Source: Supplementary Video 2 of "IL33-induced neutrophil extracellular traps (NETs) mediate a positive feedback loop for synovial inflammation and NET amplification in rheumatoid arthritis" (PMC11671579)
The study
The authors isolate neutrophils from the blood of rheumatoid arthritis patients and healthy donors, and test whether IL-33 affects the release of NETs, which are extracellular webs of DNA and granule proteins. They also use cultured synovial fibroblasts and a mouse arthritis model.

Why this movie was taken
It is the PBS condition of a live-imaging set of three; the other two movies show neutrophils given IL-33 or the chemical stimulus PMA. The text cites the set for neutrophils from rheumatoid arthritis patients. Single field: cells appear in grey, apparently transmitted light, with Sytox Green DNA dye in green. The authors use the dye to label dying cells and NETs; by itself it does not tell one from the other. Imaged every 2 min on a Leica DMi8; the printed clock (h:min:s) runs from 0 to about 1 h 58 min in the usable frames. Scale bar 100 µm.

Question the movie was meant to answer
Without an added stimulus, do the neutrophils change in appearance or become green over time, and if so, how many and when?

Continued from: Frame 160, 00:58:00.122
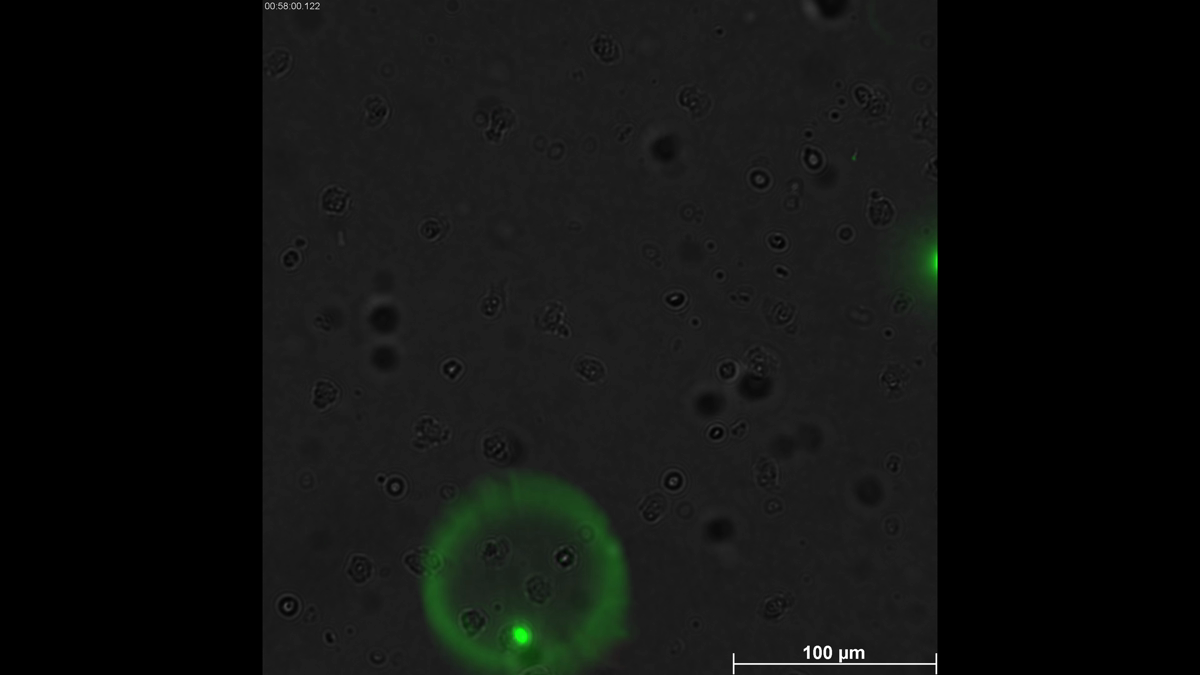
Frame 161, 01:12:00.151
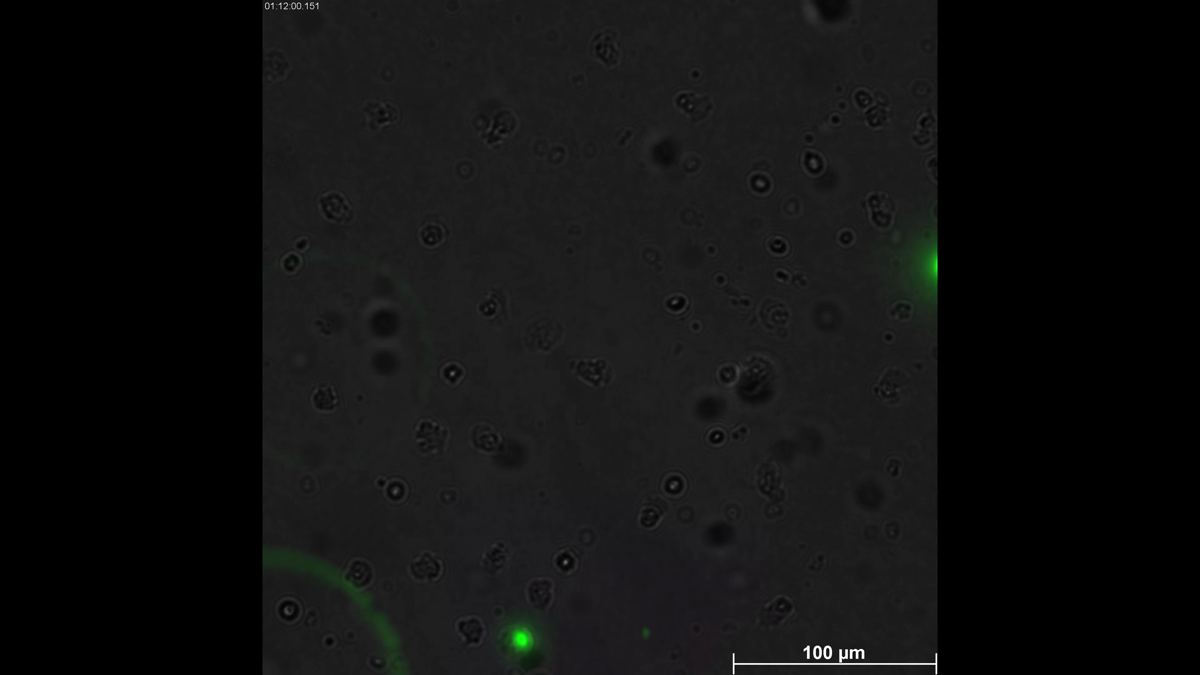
The neutrophils still hold out Sytox at 72 min and keep changing shape, so 14 more minutes without stimulus have added no lasting dye entry. The neutrophil that straddled the ring's rim, and those inside it, are now unstained and granular, which again supports passing out-of-focus DNA. A new arc in the lower left corner, and a fainter one above it, probably have the same origin; the neutrophil on the brighter arc needs a later frame to confirm it is intact.

Near the centre-left, the knobbed neutrophil has withdrawn its extension and spread into a thin, low-contrast disc, about 20 µm wide, probably through actin-driven flattening and integrin adhesion. Its neighbour has become angular, while one below centre has contracted into a compact round body. The flattening cell has moved about 10 µm, but most others lie within 1–2 µm of where they were at 58 min, so they remodel almost in place rather than migrate.

The dead cell's DNA remains compact. Its wider, smooth halo is more likely out-of-focus light than a chromatin web, although slow DNA leakage cannot be excluded.

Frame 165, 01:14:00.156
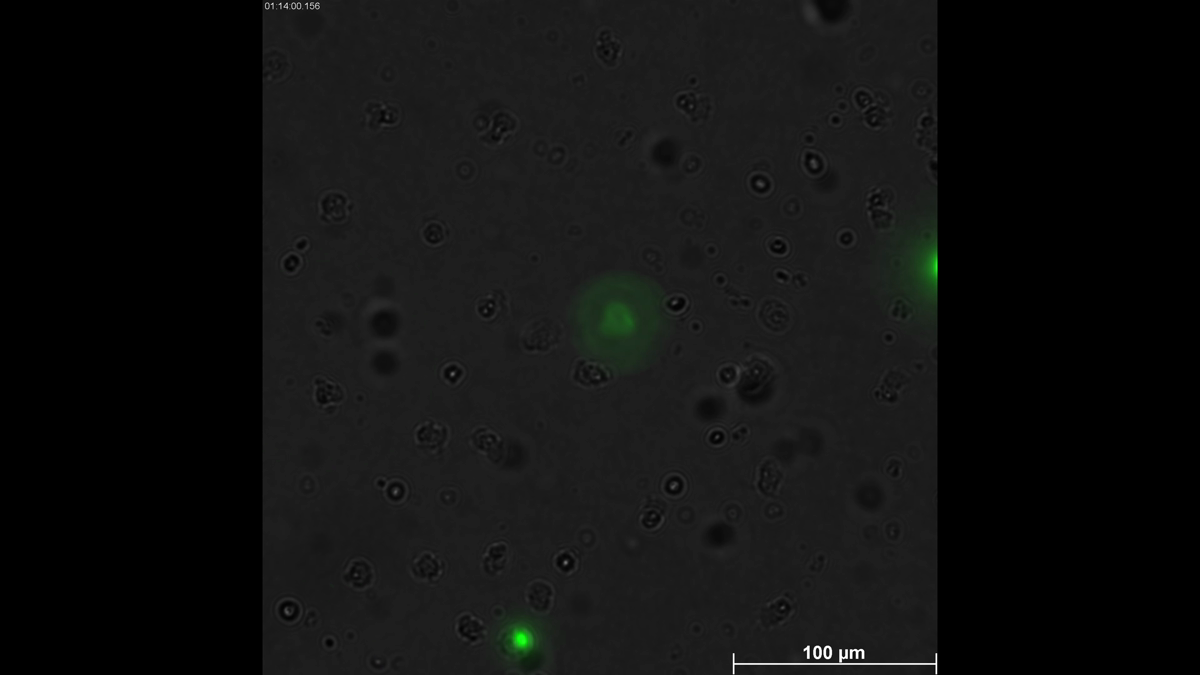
The neutrophil that lay on the bright arc at lower left has kept its membrane intact: the arc has gone and the cell is unstained and granular, passing the test set two minutes ago. A new Sytox-positive body, about 45 µm across with a brighter 15–20 µm core, now lies over bare dish near the centre. No cell occupied that spot before, and the neutrophil at its lower rim remains granular without obvious staining, so this is probably another dead cell or DNA clump drifting above the dish, not a NET from an attached cell.

The living cells continue to reshape almost in place. That rim neutrophil has withdrawn its pointed side into a compact oval, and a scalloped one at lower left has smoothed its edge, whereas a rounded cell near the left edge has pushed out knobs. Retraction and protrusion in different cells at once suggest unsynchronised actomyosin activity, with no common stimulus. The dead cell's DNA remains compact, without a visible web.

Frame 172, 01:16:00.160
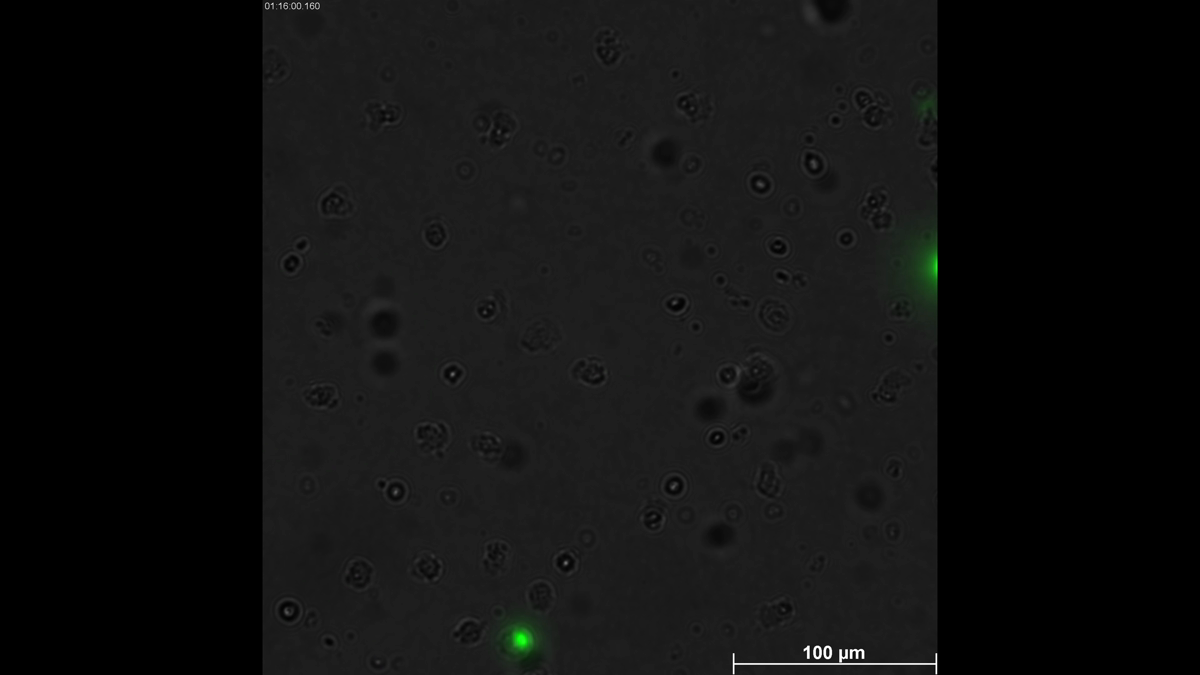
The neutrophil at the lower rim of the central Sytox-positive body has kept its membrane intact: the body has gone, and the cell beside it is unstained, granular and slightly rounder. No web remains on the dish, supporting drifting dead material over a NET. The very thin neutrophil nearby also still excludes dye, so its flattening looks like spreading by a living cell rather than collapse after death.

A faint new signal lies beside, and partly over, the upper end of a neutrophil at the upper right edge. It could be a passing DNA fragment or early membrane leakage; only persistence would favour leakage.

Elsewhere, the knobbed neutrophil near the left edge has smoothed into a sideways oval and shifted about 4 µm, while an elongated one below centre-left has drawn in its trailing side, consistent with continuing actin protrusion and actomyosin retraction. The dead cell near the bottom still holds compact DNA.

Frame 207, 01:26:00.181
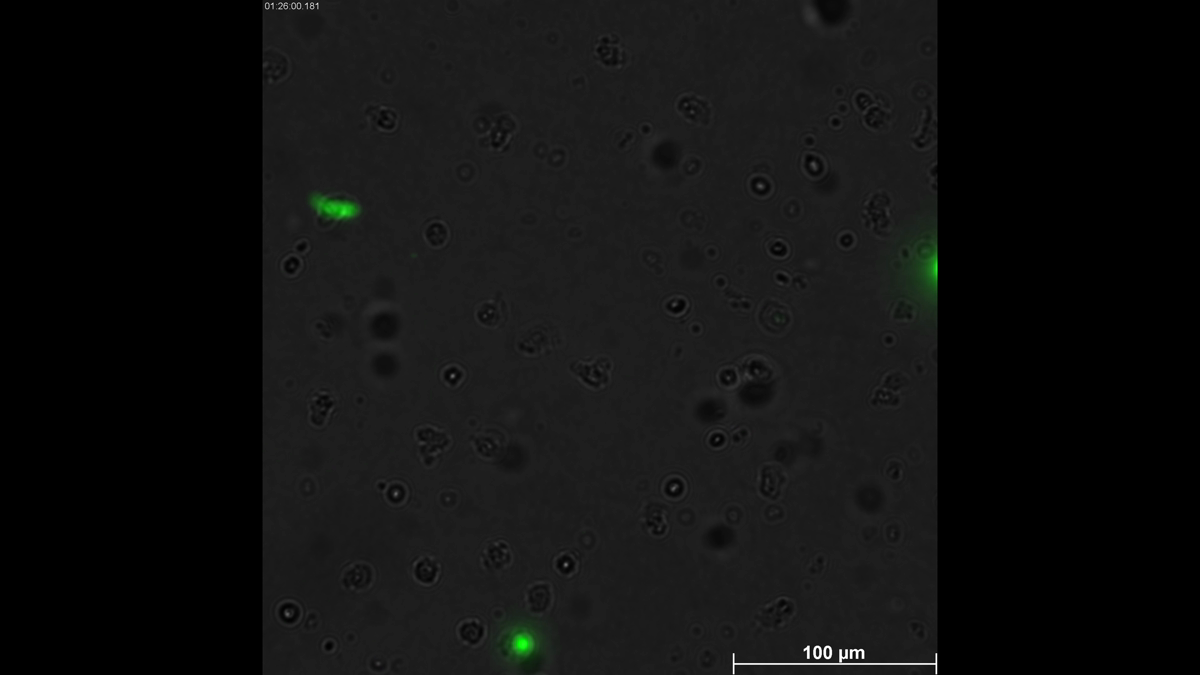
A second neutrophil, large, round and right of centre, is probably beginning to lose its barrier to Sytox. A faint spot appears inside it at 80 min and stays in place through 86 min while slowly brightening. The cell had almost stopped reshaping by 76 min, before any dye entered, so its cytoskeleton seems to have gone quiet before its membrane leaked. In NETosis, actin disassembly precedes the other visible steps (PMC7502743), but an apoptotic or injured cell could also stop moving first.

Another cell, in the upper left, now lies under a bright, elongated DNA signal. It was unstained and granular at 84 min; two minutes later the signal, about 25 µm long and 12 µm wide, extends beyond it on one side, while parts of its outline remain visible. This could be sudden DNA release, but the cell showed no gradual dye entry, and a similar elongated body crossed the left edge at 78 min and was gone by 80 min. Drifting DNA or dead material is therefore likelier; persistence would favour death or NET release.

The upper-right neutrophil with faint signal at 76 min is unstained, so leakage is not supported. Most others keep remodelling: a central one becomes angular and one below extends a tail. The first dead cell retains compact DNA.

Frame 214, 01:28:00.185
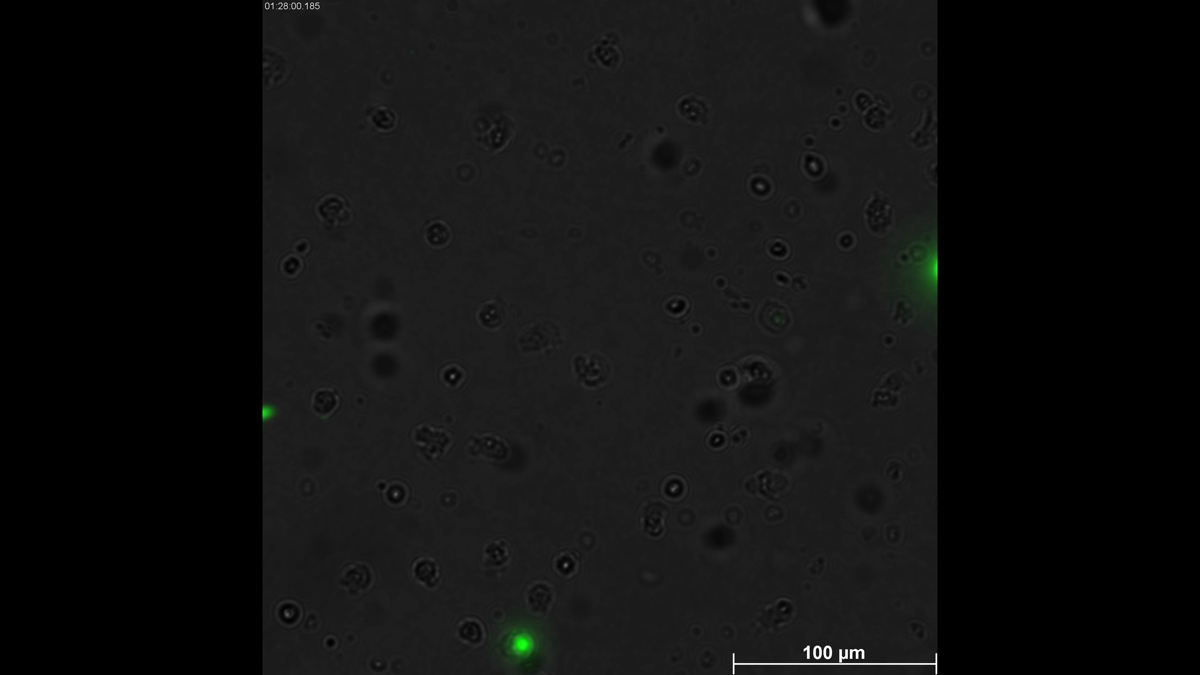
The upper-left neutrophil has kept its membrane intact: the bright, elongated DNA signal has gone, leaving an unstained, granular cell with a small bulge and no web on the dish. This supports drifting DNA or a dead cell over NET release. A new signal is cut off by the left edge and may be similar material; a faint trace on the lower rim of the neutrophil beside it needs to persist before it suggests leakage.

The large, round cell right of centre, about 17 µm across, stays still and brightens a little more. Its weak Sytox signal has now lasted eight minutes as a spot about 6 µm wide, so it is probably a second cell losing its membrane barrier, with little dye bound so far.

Other living neutrophils keep remodelling: the angular central cell rounds up, the one near the left edge draws in its tail and becomes round, and one at lower right broadens sideways, consistent with actomyosin contraction and actin-driven protrusion. The first dead cell near the bottom still holds compact DNA.

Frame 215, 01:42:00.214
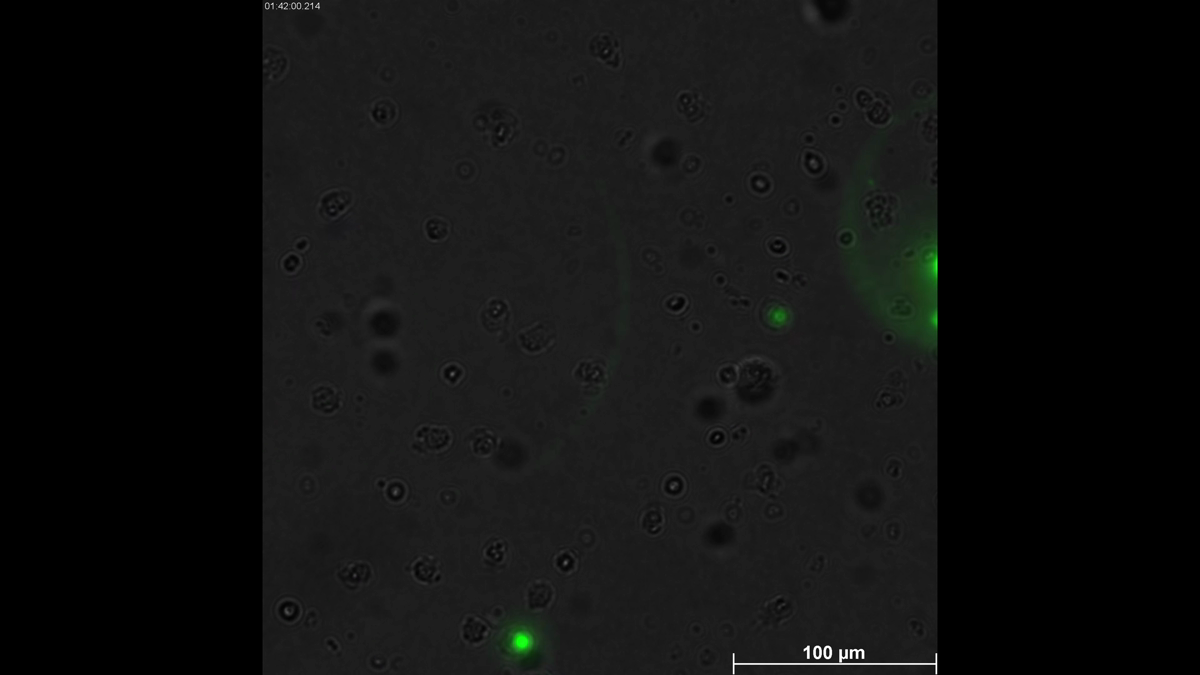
A second cell has now lost its barrier to Sytox: the large, round one right of centre, faintly stained at 88 min, is clearly brighter in the same place, as persistent leakage predicts. Its dye entry looks slower than in the first dead cell, so the membrane breach may be smaller. The DNA signal, about 10–12 µm across with a brighter core, stays inside a smooth outline. Swelling and passive death fit, but chromatin decondensing before NET release would also fit; no web is visible.

The broad disc at the right edge and the fainter central arc are probably defocused DNA or dead cells, since neutrophils beneath them remain granular without clear staining of their own. A second bright source at that edge needs to persist before it counts as settled. The faint trace on the neutrophil near the left edge has gone, arguing against leakage there.

Living neutrophils still remodel: the thin central cell has drawn in, while one below the newly stained cell now looks like a broad, granular disc, consistent with actomyosin contraction and adhesive spreading.

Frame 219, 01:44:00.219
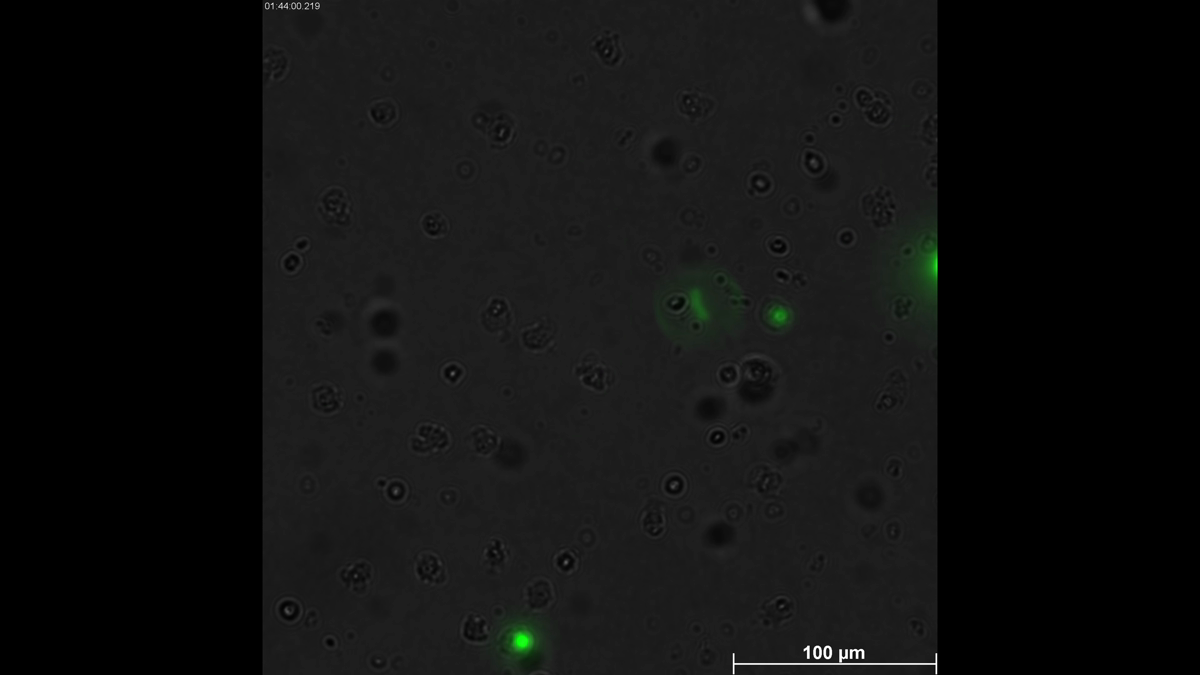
The second dead cell, right of centre, still holds its stained DNA in the same 10–12 µm area inside a smooth outline. Its membrane has stayed leaky, but its chromatin has not visibly spread, so a NET is still unsupported.

The neutrophils under the broad disc at the right edge are unstained and granular now that it has gone, so they kept their membranes intact. The second source at that edge vanished too, so it was probably drifting; the long-standing one remains. A new halo, about 45 µm across with a 17 µm bar-like core, overlies a probable red cell and bare dish where no neutrophil lay, so it is probably another passing dead cell or DNA clump.

Living neutrophils keep remodelling: one at upper left broadens, while one at the top draws in its tail, consistent with protrusion and actomyosin retraction. The broad cell below the second dead cell has drawn its near-side spread back into a rounder body, uncovering more of the out-of-focus object it partly overlies, so that spreading was reversible within two minutes.

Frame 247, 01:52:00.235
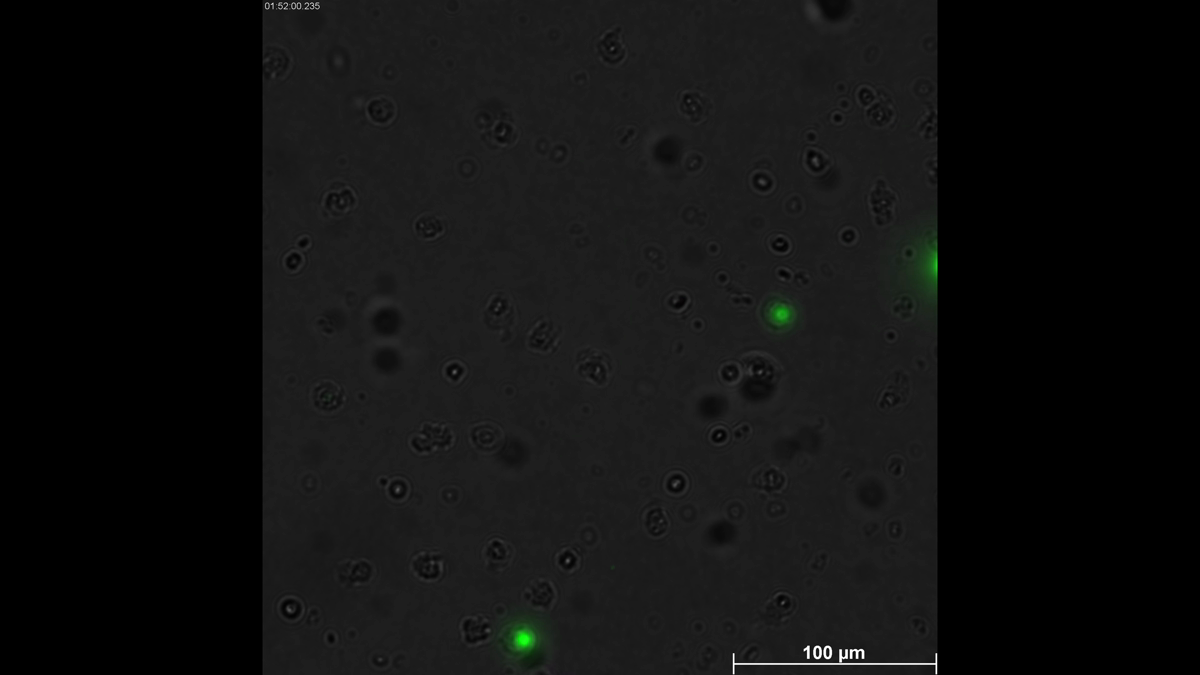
The second dead cell, right of centre, keeps taking up Sytox: its DNA signal brightens by about 40% over these eight minutes. Dye is probably still reaching chromatin through a slow leak. The stain seems to fill more of the cell, but its width at half brightness stays near 8 µm, so this is mostly stronger glow from the same DNA, with no clear sign of chromatin loosening. The signal stays within the smooth outline, and a released NET remains unsupported. The first dead cell holds steady, while the right-edge source fades slightly.

A third neutrophil, near the left edge, may be starting to leak: a very faint signal appears at its centre by 110 min and is slightly stronger at 112 min. The cell is round and has hardly changed shape since 102 min, so, like the second, it seems to have become still before dye entered. The signal must persist to count.

The halo with the bar-like core was gone within two minutes, which supports drifting material. Other neutrophils still remodel: one at upper right narrows and elongates, one at the top extends a point, and a spiky one at lower left rounds up. Another, left of centre, becomes a smooth disc but still excludes dye, so rounding alone does not show death.

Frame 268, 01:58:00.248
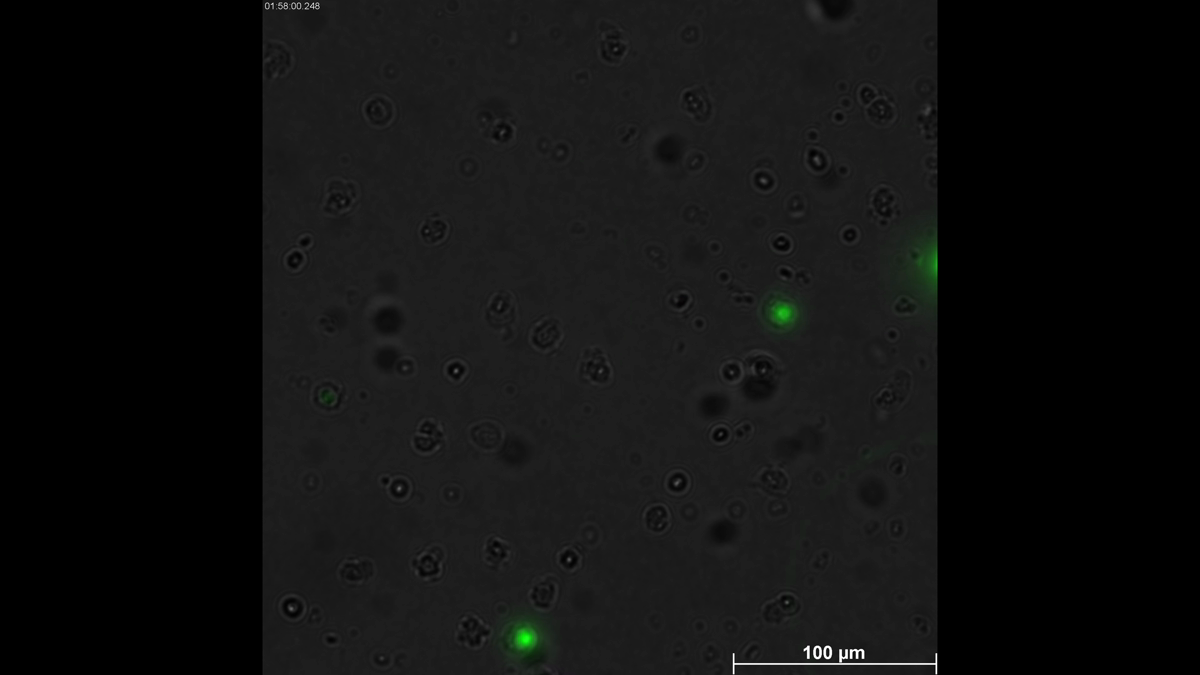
The third neutrophil, near the left edge, is losing its barrier to Sytox. Its faint central signal persists at 114 min, is roughly twice as strong at 116 min and stronger again at 118 min. An arc of out-of-focus DNA crossed nearby at 116 min, but the signal came before it and outlasts it, which favours leakage over bent light. The stain, about 6 µm wide and still weak, lies at the centre of a rounded, granular outline of unchanged size, so chromatin has not visibly escaped. Membrane-impermeable dyes can enter gradually late in NETosis as well (PMC10285529), so these few time points cannot show how this cell will die.

The second dead cell is still brightening, by about 10% since 112 min, with little change in width and no web. The first holds steady, and the right-edge source keeps fading, perhaps through bleaching or DNA loss.

Most other neutrophils exclude dye and still remodel: a broad, scalloped one at lower left draws into a compact body, and an elongated one at upper right rounds up, probably through actomyosin contraction. Over about two hours without stimulus, three in-focus cells gained lasting signal, the third still weakly, with no clear NET release.

